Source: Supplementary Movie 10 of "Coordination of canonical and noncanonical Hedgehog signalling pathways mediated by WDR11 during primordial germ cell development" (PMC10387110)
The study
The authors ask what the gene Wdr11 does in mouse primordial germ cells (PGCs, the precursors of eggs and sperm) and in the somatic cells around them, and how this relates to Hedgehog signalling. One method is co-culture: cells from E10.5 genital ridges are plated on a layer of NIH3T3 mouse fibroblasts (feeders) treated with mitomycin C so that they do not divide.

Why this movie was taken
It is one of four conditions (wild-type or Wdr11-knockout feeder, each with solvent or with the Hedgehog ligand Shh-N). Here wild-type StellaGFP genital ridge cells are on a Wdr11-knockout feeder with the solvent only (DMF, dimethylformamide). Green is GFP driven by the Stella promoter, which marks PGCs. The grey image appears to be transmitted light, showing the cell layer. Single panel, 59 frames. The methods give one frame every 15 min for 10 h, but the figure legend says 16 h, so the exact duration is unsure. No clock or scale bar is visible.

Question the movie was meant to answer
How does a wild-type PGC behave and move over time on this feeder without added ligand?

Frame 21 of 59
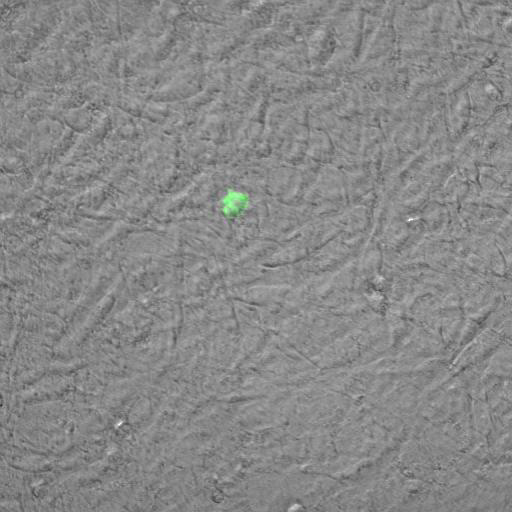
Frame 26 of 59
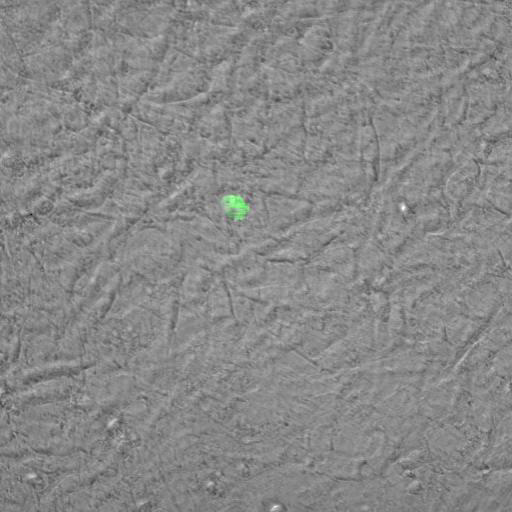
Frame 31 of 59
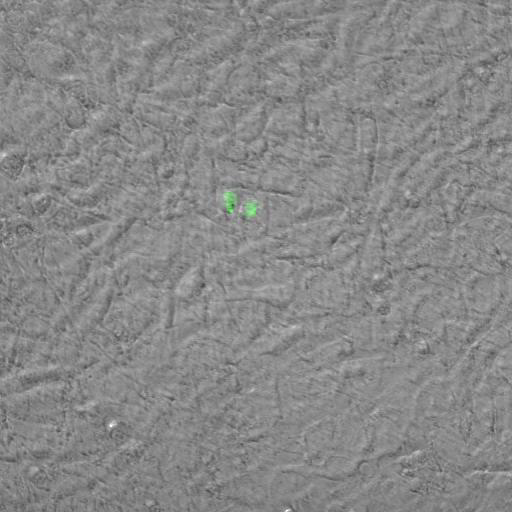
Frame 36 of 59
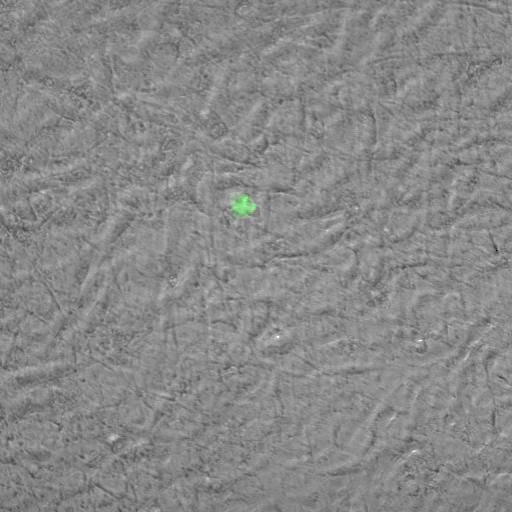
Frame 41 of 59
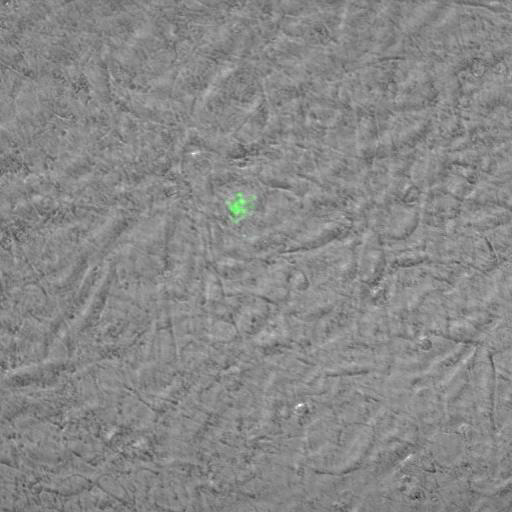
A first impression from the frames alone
One Stella-GFP body becomes two separate bodies, then one again. Frames: the cell is compact at 29, two-lobed with a dim neck at 30, and two bodies with no detectable GFP between them at 31 and 32. It is one lobed mass at 34 and 35 and one compact body of about the original size at 36. Established: PGCs proliferate around this stage, and sister germ cells can stay joined by bridges. Inference: the candidates are a stretched cell with a very thin neck that recoils, cytokinesis that regresses to a binucleate cell, daughters that re-adhere, or a large cytoplasmic lobe that is nearly pinched off and taken back. Return to one body without added area favours recoil or regression over two free daughters. The background mentions neither division nor fission and re-fusion.

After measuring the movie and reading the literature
A mouse germ cell splits, then rejoins
In one of eleven filmed mouse germ-cell precursors, the green cell became two nearly equal bodies for about 45-60 minutes and then one compact mass again; it may have divided and its daughters stuck back together, or it may have stretched and recoiled, and the images cannot tell which.

What cannot be tested comes first: the movie has no nuclear or membrane marker and no depth, so division, stretching and reversed division cannot be separated. The event is one event in 1 of 11 tracked cells.

What is seen. The first reader's description holds. The green germ cell is compact at frame 29, furrowed at 30, two bodies at 31 and 32, a dumbbell at 33, one lobed mass at 34-35 and one compact body at 36. The bodies are nearly equal (279 and 237 px, then 248 and 233 px), and green between them falls to background. The dip is 70-95% deep over four successive frames. Stage and focus are steady. At 15 min per frame the two-lobed state lasts about 45-60 min. A caution: frame 11 shows a 51% dip inside one outline, so dips alone can mislead.

What it may be. Division with the daughters drawing back together is my leading reading, at about 40%. Near-equal halves fit, and divisions are expected: about 22% of wild-type PGCs carry the mitosis mark in the paper's sections, and numbers grow on these feeders. Several measurements go against it. Frame 36 is smaller than the starting cell, no second split follows, and mean area afterwards is only 1.07 times that before (1.00-1.14), against 1.26 for two spheres side by side. It reaches 1.16 only at frames 51-59, when spreading is as likely.

A single cell stretching and recoiling is almost as likely, at about 38%. This cell elongates repeatedly (frames 14, 15, 19, 46, 56), and confined mouse PGCs deform strongly and sometimes fragment. A neck above or below the optical plane would vanish, and summed area drops at 31-32. Regressed cytokinesis stays possible at about 12%.

Does it repeat? No: 0 of 10 other cells in five co-culture movies show a near-equal split lasting two frames; only small, unequal or single-frame flags appear. No clear division was available as a positive control. Nothing follows about Wdr11, solvent or feeder.

Is it known? The source paper uses Movie 10 for distance only and does not mention the event. Linked sister germ cells and fragmenting PGCs are published; a live split-and-rejoin was not found. It is a small, single observation whose likeliest causes are ordinary. Reporters for nuclei and membranes in z-stacks every 1-2 min would decide.

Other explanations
1) One motile cell stretched into a dumbbell, its thin neck out of the optical plane or lost in compression, then recoiling: about 38%, nearly tied. For: the cell elongates repeatedly (axes 40 x 25, 40 x 22, 40 x 21 px at frames 14, 15, 19; 43 x 24 at 46; 45 x 23 at 56); it returns to original area; summed area falls during the gap; mouse PGCs deform strongly when confined. Against: near-equal rounded lobes with background between for two frames; a large nucleus should make lobes unequal (inference). 2) Cytokinesis that regresses to a binucleate cell: about 12%. For: the sequence, and one compact body at 36. Against: no nuclei can be counted; no sign needs it over 1. 3) Large bleb or cytoplast taken back, or a dying cell: about 6%. Against: near-equal parts; the cell stays bright and mobile to 59. 4) A second green cell or display artefact: about 4%. Against: no second green cell in the field before or after (only specks of 8 px at 49 and 24 px at 53), area not doubled, steady stage and focus.

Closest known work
Nearest: PMC12998503 (opened, passages): live mouse PGCs to E9.5 deform strongly under confinement; some fragment, and one fixed nucleus was split in two. Same: extreme deformation towards two parts; differs: fragmentation is reported as damage, with no return to one cell in the passages read. PMC12978699 (opened, passages): mouse cysts form by mitoses starting at E10.5 with arrested furrows; by the 8-cell stage cyst cells gather in rosettes. Same: stage and linked daughters; differs: no live rejoining of a first pair. PMC12409985 (opened, passages): review of mouse PGC shapes and confinement. PMC7181751 (opened, passages): related genital-ridge motility assay, 15 min for 16 h, no such event in passages read. PMC9669650 (opened, passages): review of incomplete germline cytokinesis; the passages read concern C. elegans. PMC5702049 (not opened, abstract): 70% of sisters stay neighbours in gut organoids. What is left as new: one live two-body state returning to one mass in a cultured mouse PGC, of unknown cause.

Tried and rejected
Drift, focus jump, repeated frames and clipping were measured and do not explain the gap. The grey layer was inspected for a neck or feeder edge: frame 31 has dark and bright spots between the bodies and 33 a bordered, tapering contact, neither resolved. Total green was not used because the overlay clips in other frames and chroma is subsampled. Area as a one-versus-two-cell test was run and does not decide; the mean ratio of 1.07 leans against two spheres side by side. My earlier reliance on the late area rise was too strong and has been cut back. The dip test alone is not specific: frame 11 gives 51%; depth above 70% in four successive frames is what sets 30-33 apart.

